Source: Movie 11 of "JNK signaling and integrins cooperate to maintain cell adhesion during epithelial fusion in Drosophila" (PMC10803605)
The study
The authors film living Drosophila embryos during dorsal closure, when the lateral epidermis on each side moves towards the dorsal midline over an opening covered by the amnioserosa. They test how JNK signalling and integrins relate to each other in this process.

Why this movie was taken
The embryo is homozygous for mys1, a zygotic null mutation in the integrin beta subunit Myospheroid; a mys1/+ embryo was filmed for comparison. Puc-Gal4 drives UAS-GFP to report expression of puckered (puc), a JNK target gene; GFP is stable, so its signal can outlast expression. Ubi-LifeAct-YFP labels actin and outlines the amnioserosa and the epidermal leading edge. Single panel, dorsal view, time-lapse confocal; anterior is left. Both reporters appear to share one Fire colour scale (dark blue low, yellow-white high). The printed clock runs from 00:00 to 20:36, probably hours:minutes (unit not printed), about 12 min per frame over 104 frames. Scale bar 30 µm.

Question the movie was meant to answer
Where is the puc reporter expressed in an embryo lacking this integrin subunit, and does its signal change over time?

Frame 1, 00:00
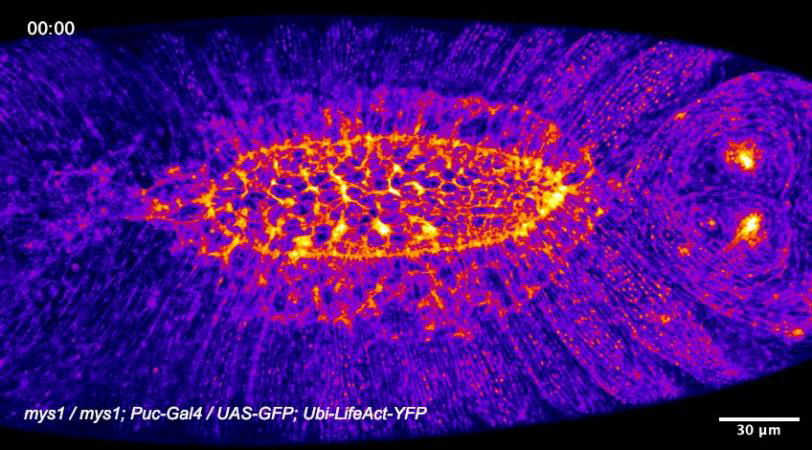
Dorsal closure draws two sheets of lateral epidermis together over the amnioserosa, the temporary tissue filling the dorsal gap. In other work, amnioserosa cells contract and an actin cable tightens along the epidermal leading edge, while the sheets zip together at both canthi. JNK in the leading-edge cells switches on puc, whose phosphatase product feeds back to restrain JNK. Integrins containing Myospheroid help anchor the amnioserosa to the yolk sac (PMC4718732) and to the epidermis. Maternally supplied protein probably still supports early closure in this zygotic null, so the test is where puc is active, and for how long, as integrin runs out.

Closure is already well under way. The amnioserosa is continuous inside an eye-shaped opening about 135 µm long and 45 µm wide, and the flanking epidermal cells lie stretched toward the midline, so the tissues still appear attached and under tension. Signal is strongest in the leading edge, the posterior canthus and the amnioserosa, whose cells are outlined unevenly with some thick, branching patches. A patchy band with similar branching signal flanks the opening and is probably peripheral amnioserosa tucked beneath the epidermis. The paired posterior spiracles are also bright. GFP and LifeAct share one scale, so the margin probably combines puc reporter with cable actin. The amnioserosa is probably mostly LifeAct: in companion movies it stands out in a mys1 embryo carrying LifeAct alone, but stays dim in the mys1/+ puc-reporter embryo.

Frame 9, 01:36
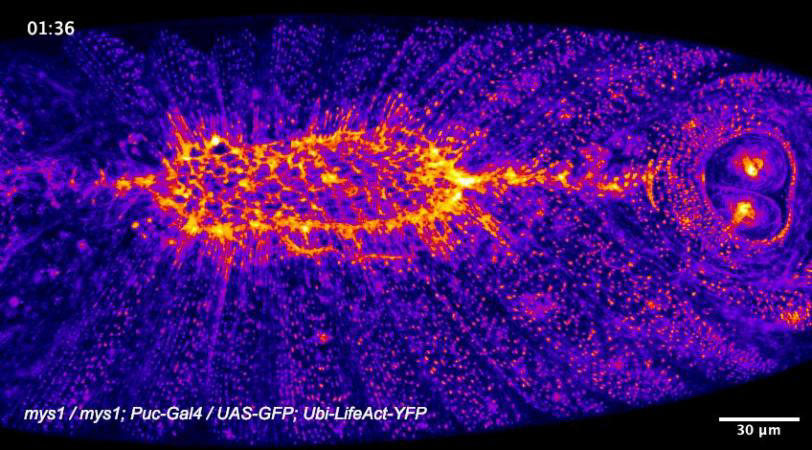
The epidermal sheets keep zipping from the posterior end, but the anterior end begins to slip, so closure stalls. The opening narrows quickly to about 31–34 µm in the first 36 minutes and loses about a quarter of its area by 01:12. From about 00:48 its anterior end recedes anteriorly by 10–15 µm, offsetting the length gained at the posterior canthus, and the area creeps up again. By 01:36 a small gap has opened between amnioserosa and leading edge near the anterior corner of one flank, so local detachment has probably begun. Failing integrin-dependent anchorage is a likely cause. The blunted anterior end, with epidermal cells fanning towards it, suggests that tension concentrates there. Behind the posterior canthus the sheets meet in a puncta-lined seam, and the posterior spiracles draw together.

Streaks shaped like elongated cells now radiate from the margin, as expected if puc-driven GFP fills leading-edge cells. The new seam starts to brighten after about 01:00, which fits reporter accumulating in cells that have just met. The patchy band flanking the opening draws inwards, as expected of peripheral amnioserosa underneath the advancing epidermis. Rows of puncta sharpen across the epidermis, probably actin-rich precursors of cuticular hairs.

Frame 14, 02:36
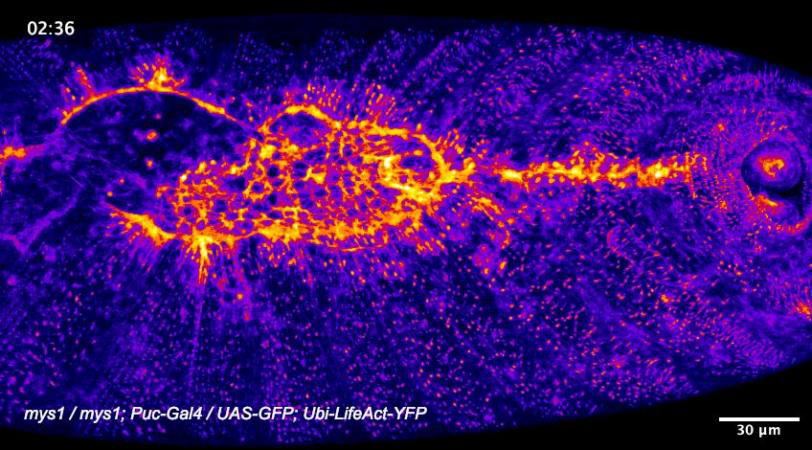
The amnioserosa tears away from the epidermis at the anterior of the opening, and closure there goes into reverse. The small gap at the anterior corner of one flank widens slowly until 02:12, then runs from about 15–18 to 70–80 µm in two frames. The freed leading edge springs laterally into a smooth arc, as expected of a taut actin cable pulled by the epidermis, while the amnioserosa recoils posteriorly toward the opposite flank and bunches up. The anterior seam also draws back, so that canthus is lost, whereas the posterior seam holds. Lost integrin adhesion is the likely cause, with tension extending the initial break.

The separation shows that freed epidermal edge and amnioserosa each carry strong signal. The edge's clustered, cell-shaped streaks suggest puc reporter, though its thin line is probably mostly LifeAct-labelled cable. Meanwhile the posterior seam brightens steadily, while the lateral epidermis does not. New GFP is therefore probably still accumulating in fused cells, from ongoing or very recent puc expression, with cell packing contributing. In a companion LifeAct-only mys1 movie the midline does not stand out like this, so actin alone is an unlikely explanation.

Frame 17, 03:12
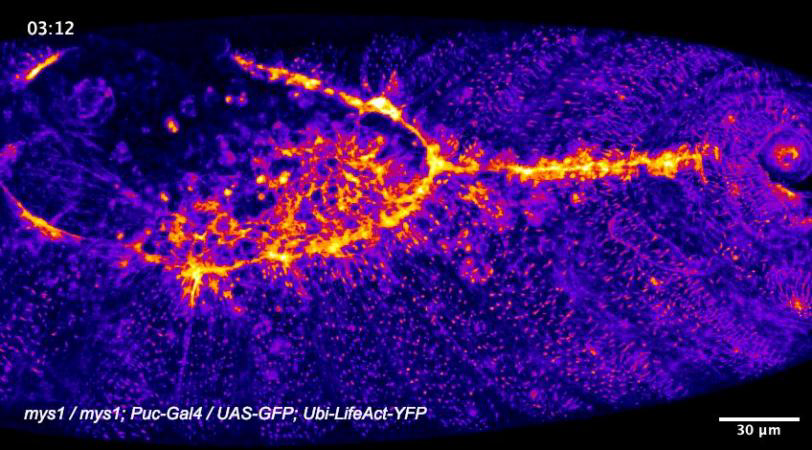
The epidermis peels away from the amnioserosa along almost the whole of one flank, so the tear becomes general dehiscence of the opening. At 02:48 this edge is still scalloped, bowing outward between a few remaining attachments. By 03:00 these have given way, and the edge forms one sweep to the posterior canthus, its anterior part then pulling over the embryo's side. The opposite edge also draws back anteriorly. This stepwise failure suggests that each break loads the next attachment. The posterior seam still holds and sharpens into a straight line, so fused epidermis resists this tension.

The amnioserosa stays fixed to the other flank, but its network collapses into irregular strands and rounded bodies, probably contracting or dissociating cells. Internal tissue is now exposed.

The freed margin breaks into bright, cell-length segments, consistent with GFP-filled leading-edge cells turned edge-on, though bunched actin contributes. Reporter signal thus appears to persist after detachment. The posterior seam goes on brightening while the tear spreads, so puc-driven GFP probably still builds up where the sheets have fused, even as the leading edge ahead of them comes loose.

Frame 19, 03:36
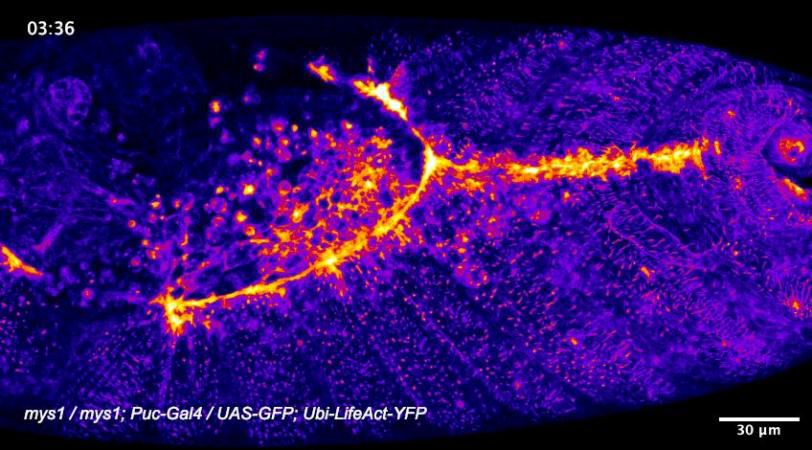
The amnioserosa breaks up into separate cells and loosens from the flank that had still held it. Its anterior half goes first: the strand network beside the edge thins to a few threads, leaving scattered round bodies, several of them ring-like as if outlined by cortical actin. These are probably rounded or dying amnioserosa cells, since losing integrin anchorage can trigger death elsewhere, though some could be haemocytes. The posterior remnant stays more netlike near the intact canthus.

As this load disappears, the second epidermal edge smooths into a taut curve. Its bright anterior node is pulled about 15 µm laterally, and the edge in front of it thins, then loses its visible continuity. Fan-like folds behind the node suggest the epidermis is pulling there. The first flank's free edge retracts further over the side, while the posterior seam holds.

The freed edges and seam remain bright, so signal persists in the epidermis. The narrowing along the second flank suggests that amnioserosa contributed much of its earlier breadth, so it need not mean puc reporter loss.

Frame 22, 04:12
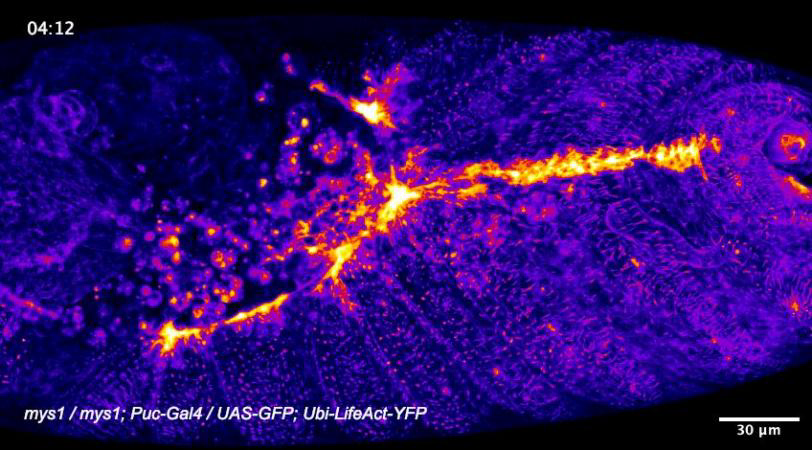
The first flank's leading edge loses its visible link to the posterior canthus. The strip joining them thins to a thread by 04:00 and can no longer be followed by 04:12, when the canthus jumps about 11 µm anteriorly and toward the second flank. That sudden shift suggests release of opposing tension, although a dim or out-of-focus link may remain. The posterior seam still holds over most of its length, but its front end now bends and frays into strands, so its fused epidermis is no longer fully resisting the pull.

The second edge breaks up too, its smooth curve becoming bright clumps joined by thin stretches. Folds run from some clumps into the epidermis, probably marking uneven pulling, while the anterior node slips about 10 µm further laterally.

The amnioserosa shrinks to a net beside the canthus. Some large bodies among the loose cells hold several bright inclusions. They may be dissociated, fragmenting amnioserosa cells or haemocytes engulfing debris; the frames cannot tell these apart.

Clumps and seam remain bright, consistent with puc-driven GFP; dim gaps may reflect stretching rather than reporter loss.

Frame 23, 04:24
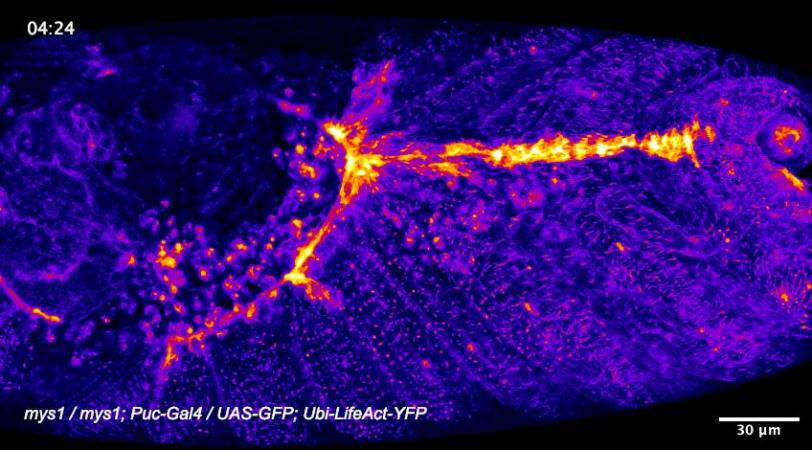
The posterior canthus jumps about 18 µm anteriorly and back toward the first flank, and the epidermal edges pull into a new arrangement around it. The bent front of the seam straightens while its posterior end stays put, so this is mainly local movement. The first flank's bright clump now joins the canthus directly, either because a dim link had survived or because the two have regained contact.

Along the second flank, the nearest clump is dragged anteriorly and laterally. The edge between it and the canthus stretches to a straight band, while the part ahead shortens and its node dims, suggesting tension has shifted.

The amnioserosa's last net beside the canthus is gone, leaving scattered round bodies. Its loss may have freed the canthus, though muscle movement could contribute. Seam and nearby edges remain bright, consistent with puc-driven GFP; the dimmer anterior node could reflect loosened actin or focus.

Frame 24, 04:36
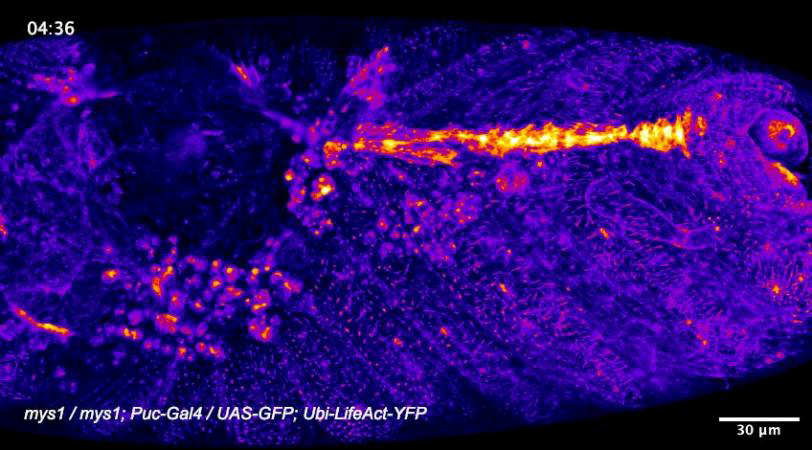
The canthus gives way, and the second flank's leading edge disappears from view in a single frame. The bright junction at the front of the seam is gone, along with the taut band and nodes that ran forward from it. The seam now ends bluntly in frayed, parallel strips, though most of its length stays bright and nearly in place. The first flank's remnant lies farther anterior and lateral, trailing a faint strand, as expected if a load-bearing link failed and the epidermis recoiled.

Stable GFP should not vanish from these cells within 12 minutes, so this is unlikely to mean puc shutting off. The edge probably retracted or curled below the imaged plane, or its cells ruptured; the frames cannot separate these.

Loose round bodies now crowd where the second edge lay and around the seam tip, several with multiple bright inclusions. Engulfing haemocytes remain possible, but some bodies could be shed edge or amnioserosa cells.

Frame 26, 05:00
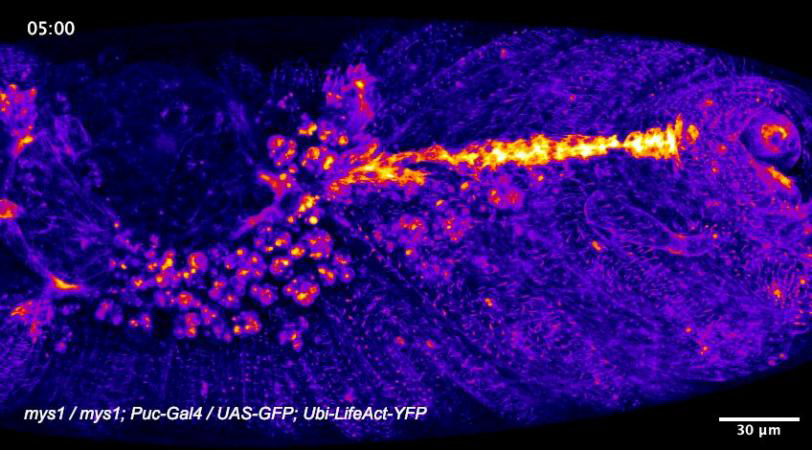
Loose round bodies accumulate around the torn seam tip and form a nearly continuous band from the second flank across to the first. By 05:00 many are about 8–10 µm across and hold several bright inclusions. They could be dissociated, fragmenting amnioserosa cells or haemocytes full of engulfed debris, an ambiguity also left open for loose cells in other closure mutants (PMC4718732). In a companion mys1 movie with LifeAct alone, the amnioserosa breaks up in place into similar bodies, which favours an amnioserosa origin for many and shows that their signal needs no puc expression. Shifting internal tissue may carry them passively.

The front of the seam swings roughly 15 µm toward the second flank and splays into strands, while its posterior end stays anchored. This suggests uneven pulling on a freed end, with fused cells still cohering behind it. The intact seam keeps brightening after the canthus has failed, so loss of the advancing edge does not stop GFP accumulating in fused cells; maturation of GFP already made could contribute.

At the anterior, a short bright segment bends into a pointed, strand-tethered node, showing that tissue there is still being pulled. It was already present at 04:36 and may be a remnant of the second edge, so that edge's disappearance may have been incomplete.

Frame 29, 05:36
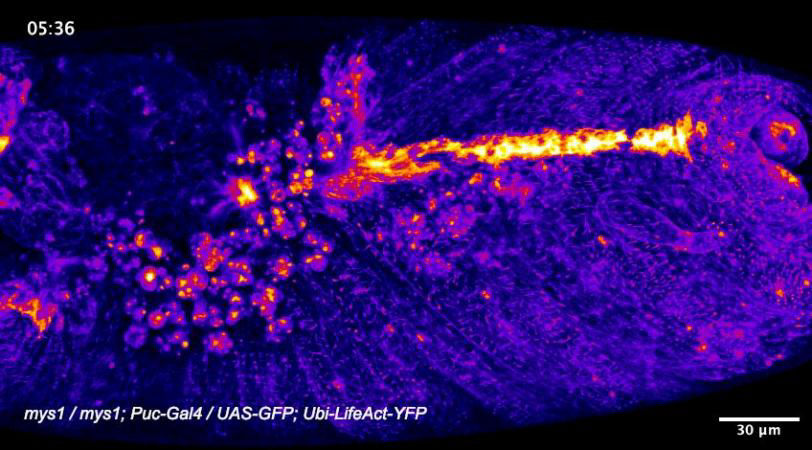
A severed strip just ahead of the seam contracts into a compact mass, probably because actomyosin keeps working once its anchorage is lost. At 05:00 it is a thin, branched strand reaching almost to the seam tip. It then thickens into a bright hook about 20 µm long, draws about 10 µm anteriorly away from the seam, and ends at 05:36 as a clump roughly 10 µm across with strands radiating from it. It may be leading-edge or amnioserosa tissue. Packing the same GFP and LifeAct into less area would explain the brightening without new puc expression, although it may also have moved into focus.

The anterior pointed node loses its shape and tethering strands by 05:12, and the bright tissue there lies more laterally, consistent with another link being released. The round bodies spread anteriorly and into the space around the clump; active haemocyte migration or passive flow could do this, and neither is resolved here.

The seam keeps its position behind a frayed, broader tip and brightens further, now near the top of the display scale. Fused epidermis therefore not only retains reporter but probably still adds to it.

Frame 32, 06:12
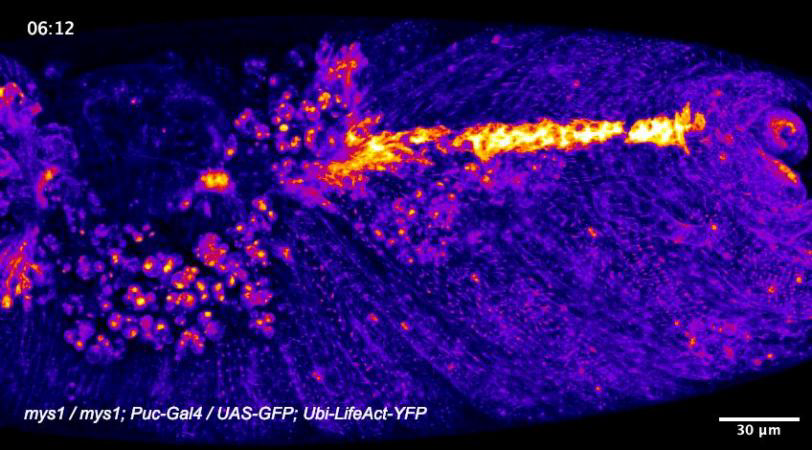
The wound holds loose cells and torn remnants that move in different directions, with no sign yet of the sheets closing again. The round bodies spread anteriorly by roughly 10–15 µm and thin out between the compact mass and the seam, separating into two main groups. One large granular body barely shifts while its neighbours rearrange around it. That argues against uniform flow, but individuals cannot be followed reliably at 12-minute intervals, so cell migration and uneven movement of the tissue beneath remain possible.

The compact mass slides about 10 µm anteriorly from 05:48 and loses most of its radiating strands without shrinking much further. At the anterior, bright epidermal remnants still deform: one combs out into parallel strands, suggesting stretch, and retracts anteriorly, while another elongates and draws towards the gap.

The seam's torn end fans out further, but behind it the fused epidermis holds its position. Its signal rises only slightly more. The slowing may mean that puc expression is declining, but the display is close to its ceiling and could hide a further increase. No new epidermal domain lights up.

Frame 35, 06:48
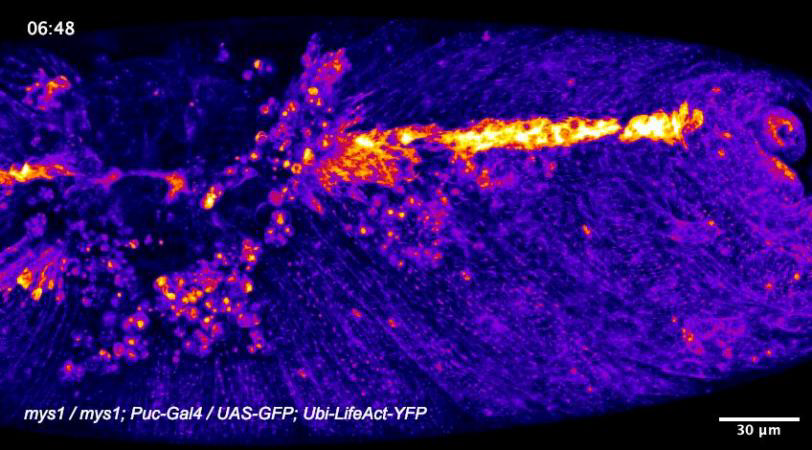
The anterior epidermis starts sliding back over the wound. Tissue on both flanks moves posteriorly by about 11–16 µm, and a bright midline strip enters the field between them from 06:24–06:36. It is probably the fused anterior seam that had been pulled out of view, so its appearance is movement of reporter-bearing cells rather than newly induced puc. What drives the slide is unresolved; contraction across the wound or movement of the tissue beneath could do it.

Two torn remnants also draw together ahead of this strip. The compact mass moves about 15 µm anteriorly while a small anterior remnant moves about 23 µm posteriorly, cutting their separation from roughly 60 to 25 µm. A strand between them, barely visible at 06:12, brightens by 06:36 and then shortens, and the mass becomes triangular, as if pulled at its corners. A contractile actin-rich link is likely, but the anterior remnant is partly carried by the sliding epidermis. The mass leaves a bright body behind.

Many round bodies gather into a tighter cluster while smaller ones scatter anteriorly, consistent with aggregation or debris breaking up. The posterior seam's torn end broadens into a spiky fan, probably splayed epidermal cells, and strong signal behind it fits puc-driven GFP.

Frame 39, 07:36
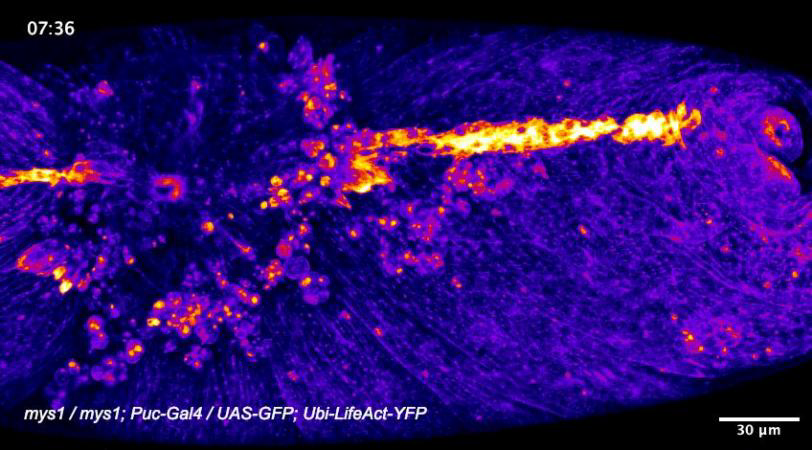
The anterior epidermis keeps advancing posteriorly but decelerates, covering part of the opening. Both flanks move together by about 11–18 µm over the interval, slowing at each step, and the bright fused seam between them lengthens into view. The striated epidermal cells on either side stay continuous with it, so this looks like an intact sheet relaxing or being drawn back rather than the edges zipping anew.

Ahead of this sheet, the strand and compact mass contract together into a small ring. By 07:00 a dim gap separates the strand from the seam tip, and no firm link is visible. Strand and mass shorten from about 33 to 15 µm by 07:12, then slow to about 11 µm, as expected when actomyosin loses much of its anchorage.

The bright body left behind stretches and beads into separate pieces. Several gather near the posterior seam tip, suggesting cell fragmentation, with haemocyte uptake possible but not resolved.

The posterior seam's splayed end collapses from a broad fan into a compact prong, with a dim gap opening beside the remaining seam. Splayed epidermal cells are probably contracting or rounding. This loss of bright area looks like rearrangement rather than puc shut-off, and the posterior seam stays bright.

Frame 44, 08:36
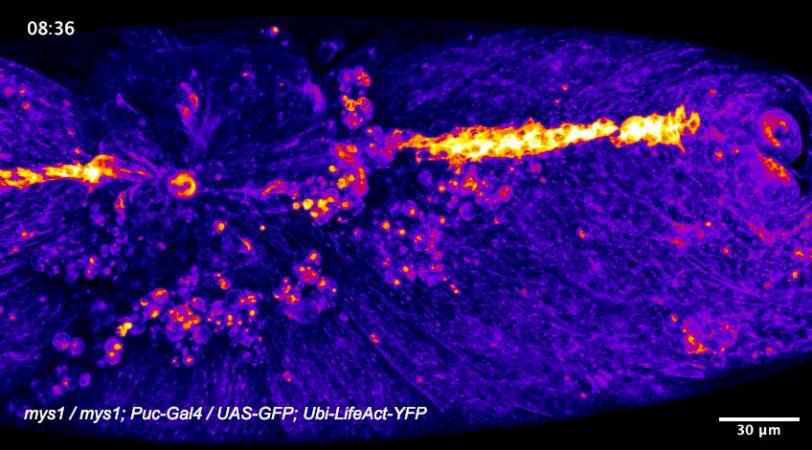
Tissue around the wound now converges on the small contractile ring, while the torn front of the posterior seam falls apart. The ring rounds up, brightens and shifts about 5 µm posteriorly. The fused anterior seam advances a further 10–15 µm towards it, and fine strands increasingly span the space between them, while long streaks in the surrounding tissue point at the ring. Actomyosin contraction probably sustains this pull. It may be a late purse-string-like puckering of epidermis, or traction from internal tissue; the epidermal margins are too unclear to tell.

The posterior seam's compact prong thins and separates by 08:00, then breaks into rounded bodies, leaving the continuous seam about 15 µm shorter. The second flank's bright anterior-lateral remnant likewise gives way to dim fragments, consistent with cell death or shedding.

Signal is thus lost where tissue disintegrates, whereas the intact posterior and anterior seams stay bright. That fits loss of cells better than puc shut-off, though stable GFP leaves current JNK activity unresolved.

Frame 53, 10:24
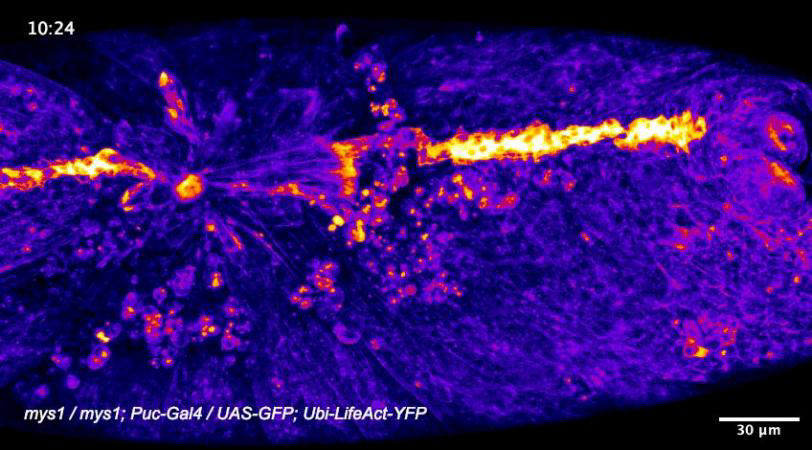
Torn tissue organises around the small contractile ring, which has probably become the focus of puckered epidermis. The ring loses its dark centre by about 09:36 and becomes a compact, angular mass, as expected of continuing actomyosin contraction, yet it barely moves. The fused anterior seam reaches it by about 09:00 and then stops advancing. Strands radiating from the mass straighten and sharpen, suggesting balanced tension. Posteriorly they fan out to a transverse band that grows, where the seam's prong had broken up, from a patch to about 20 µm long. The band faces the seam's blunted end across a roughly 23 µm gap holding round bodies, so it may be a free epidermal edge; a faint strip joins them on one side. The gap does not close.

Signal strengthens in this band and, more sharply, in a narrow anterior-lateral segment on the first flank that scarcely moves. Larval epidermis induces puc at wound margins within about 4 hours (PMC479041), so renewed expression is possible; concentrated actin, tissue packing or focus could also explain it. The anterior seam also stays bright, but its signal was carried in with the advancing sheet. The posterior seam stays bright, while many round bodies fragment or disperse.

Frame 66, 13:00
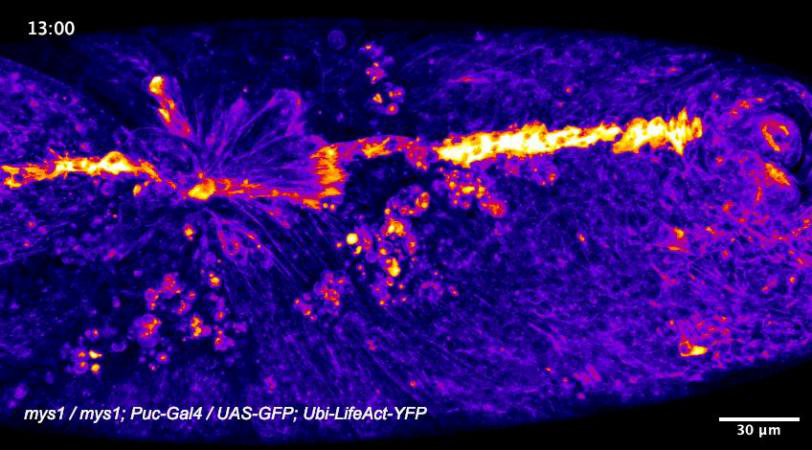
The torn epidermis rebuilds a coherent margin around the remaining opening but does not close it. The transverse band thickens into streaks running perpendicular to the gap, like elongated leading-edge cells, which strengthens the free-edge reading. The faint strip joining it to the posterior seam becomes a brighter, continuous bridge, and a second bright strip fills in gradually between the band and the contractile mass.

The mass and band draw together, from about 60 to 48 µm, while folds deepen around them, consistent with sustained actomyosin puckering. Because the band moves anteriorly, its gap to the seam widens to roughly 35 µm. Round bodies largely leave this gap and cluster along its open side, by migration or displacement.

The band's signal is transient: it climbs to a peak at about 11:30 and has partly faded by 13:00. A rise over some three hours in cell-like streaks fits a brief bout of wound-induced puc expression, but fading within the next hour or so is fast for stable GFP. Changing actin, compaction or focus may therefore explain much of it. The first flank's narrow segment, in contrast, brightens and stays bright. The posterior seam remains bright, so its stable GFP still cannot date JNK activity.

